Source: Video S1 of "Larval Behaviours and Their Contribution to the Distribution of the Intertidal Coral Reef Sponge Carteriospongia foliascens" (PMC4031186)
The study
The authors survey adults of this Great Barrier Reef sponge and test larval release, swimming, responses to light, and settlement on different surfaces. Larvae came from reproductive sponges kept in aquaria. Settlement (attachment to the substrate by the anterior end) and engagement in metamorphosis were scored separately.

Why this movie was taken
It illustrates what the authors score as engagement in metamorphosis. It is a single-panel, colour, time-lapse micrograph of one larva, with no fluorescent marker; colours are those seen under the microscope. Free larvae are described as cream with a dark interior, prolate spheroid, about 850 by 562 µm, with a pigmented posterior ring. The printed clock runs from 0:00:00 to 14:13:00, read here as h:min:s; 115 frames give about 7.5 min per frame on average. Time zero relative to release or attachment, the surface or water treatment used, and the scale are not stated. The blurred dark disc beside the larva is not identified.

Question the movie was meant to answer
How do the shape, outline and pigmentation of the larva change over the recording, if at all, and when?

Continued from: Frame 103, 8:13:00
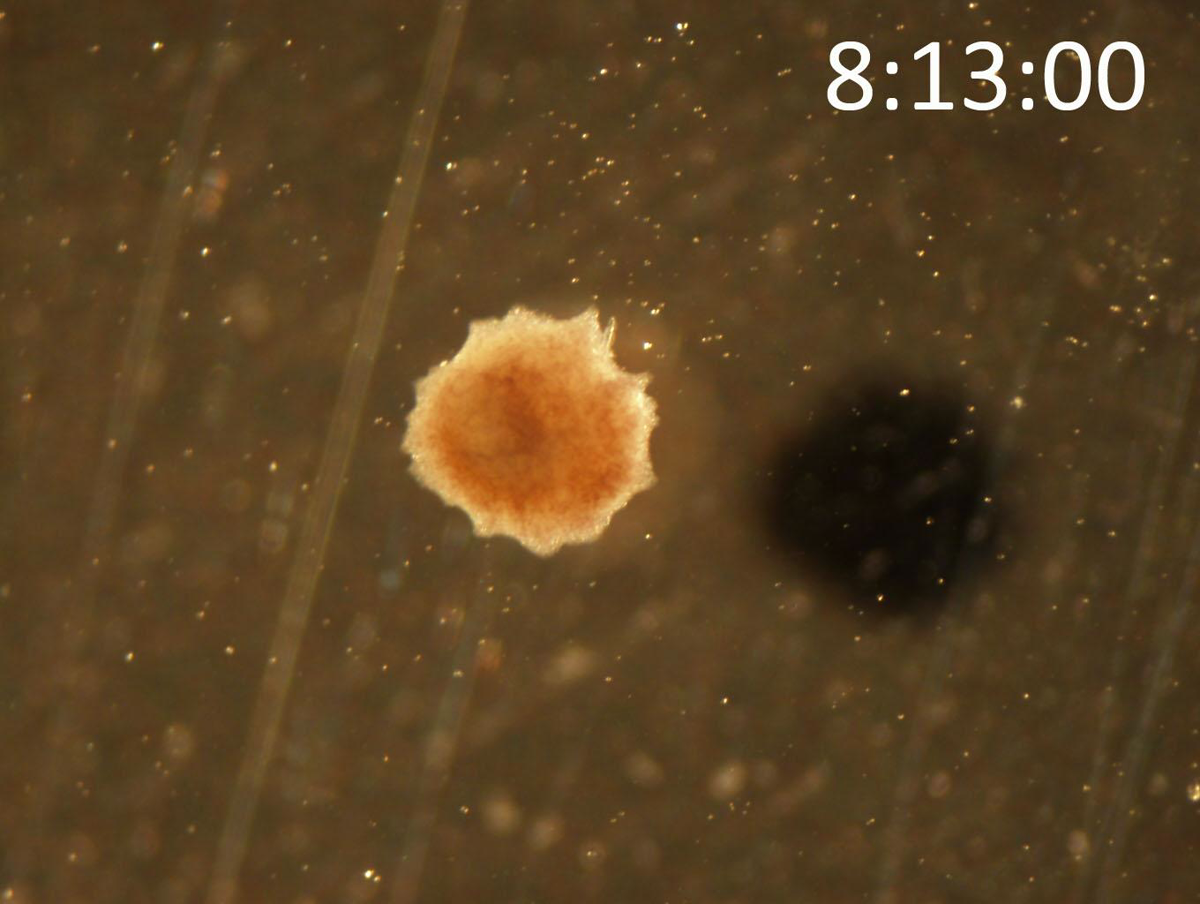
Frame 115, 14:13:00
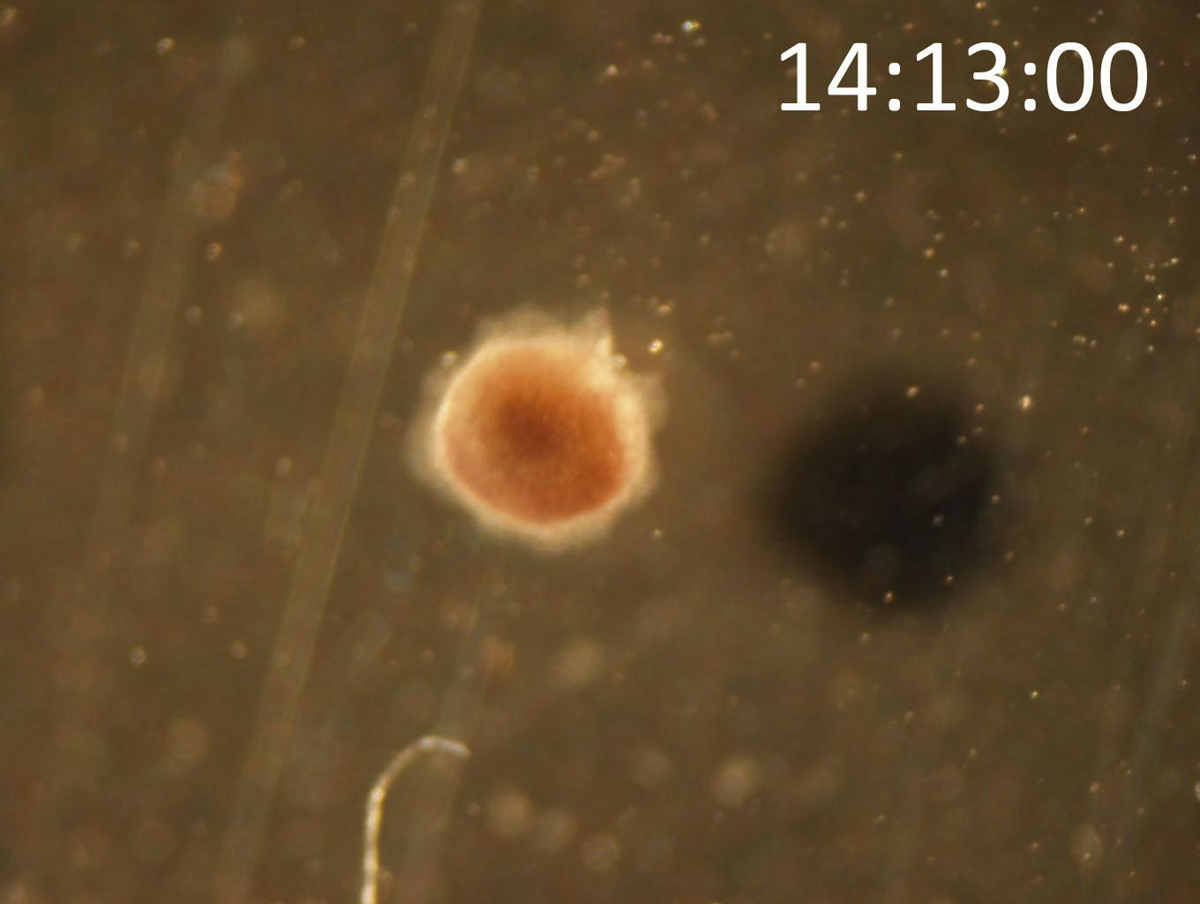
The metamorphosing sponge is sorting its tissue into a compact central mass and a thin attached skirt, while its overall footprint stays almost the same. By 10:13 the diffuse orange-brown interior has drawn together around a denser dark centre and the margin has become more translucent; by 11:13 a smooth border separates the two. Later changes are slower, with the core rounding and its edge sharpening.

Cells are probably withdrawing from the periphery and packing inward, leaving a thin layer of flattened surface and basal cells gripping the substrate. A juvenile with a thick centre and thin edge is common in other sponges. The core may also be doming upward, which would qualify my earlier "flat disc". However, the substrate goes out of focus, so the softened marginal points need not have retracted.

The pigment ring does not reappear. The dark centre could contain its pigment or simply be thicker tissue. No canals, chambers or osculum are visible by the end.

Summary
A settling sponge larva must turn a ciliated swimmer with a front-back axis into an attached juvenile, using cell adhesion, shape change and migration without nerves or muscles. This larva already appeared attached, with its pigmented posterior pole upward. By 0:07:30 its posterior dome had sunk, its outline had widened and its cream tissue had turned translucent, with brown interior showing inside the ring. The posterior tissue was then marked off as a broad cap while the ring reopened, becoming a kite by 0:11:00. The surface buckled into lobes by 0:18:30 and finer ridges by 0:24:30, probably because the surface layer exceeded its internal support. The folds persisted, slowly blending, to 0:43:00, and had relaxed by 1:13:00. A grainy, broken dark band outside the ring's remnant was already present at 0:43:00 and clearer at 1:13:00.

Spreading resumed by 1:13 and peaked at 3:13. The margin then retracted by about a tenth of the body's area by 5:13, leaving points. The layered pattern was lost by 8:13, probably through cell migration and mixing. From 10:13 to 14:13 the tissue sorted into a dense core and a thin, translucent skirt. No canals, chambers or osculum appeared.

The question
Yes, all three change. Shape changes first: the dome collapses by 0:07:30, folds between 0:11:00 and 0:18:30, and flattens by 1:13:00. The outline widens between about 0:03 and 0:07, holds through 0:43:00, is wider again at 1:13, peaks at 3:13, then partly retracts and becomes pointed from 3:43. Magnification was unchanged across the large view change, and the body ends roughly a quarter to a third wider than at the start. Pigmentation changes early too: the cream cap turns tan by 0:07:30. The closed pigment ring shrinks until 0:06:30, reopens and distorts by 0:11:00, and becomes hard to trace among folds from 0:24:30. A separate grainy band, visible by 0:43:00, is nearly gone by 7:13; an orange-brown body with a dark centre remains at 14:13.

The movie answers clearly for shape and outline, but partly for pigmentation, because furrow shadow, focus and lighting hide the pigment's fate. It shows one larva with an unknown attachment time.

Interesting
First, the ring lost about 30% of its area in six and a half minutes, then reopened to its starting size within five, developing straight sides and corners before folding inward. The surface layer may carry active tension. I am confident of the shape changes, but not of their cause. Actomyosin inhibitors, F-actin staining or laser cuts beside the ring could separate contraction from elastic recoil and loss of internal support.

Second, a grainy dark band outlasted the swimming body by hours. It traces back to greyish patches on the folded cap, outside the ring's dark border. Ring cells might have moved outward and survived, or interior cells might show through thinned tissue. My confidence in a ring origin is low. Photoconverting or dye-labelling ring cells, with a cell-death stain and sections, would test this.

Third, the margin formed points while it was retracting, with almost no advance beyond its earlier edge, and a core later separated from a thin skirt. The points may be adhesion sites that held under tension, and inner cells may withdraw under different adhesion. The pattern is clear, the mechanism a guess. Adhesion staining, varied substrates and side-view imaging of labelled cells could test it.

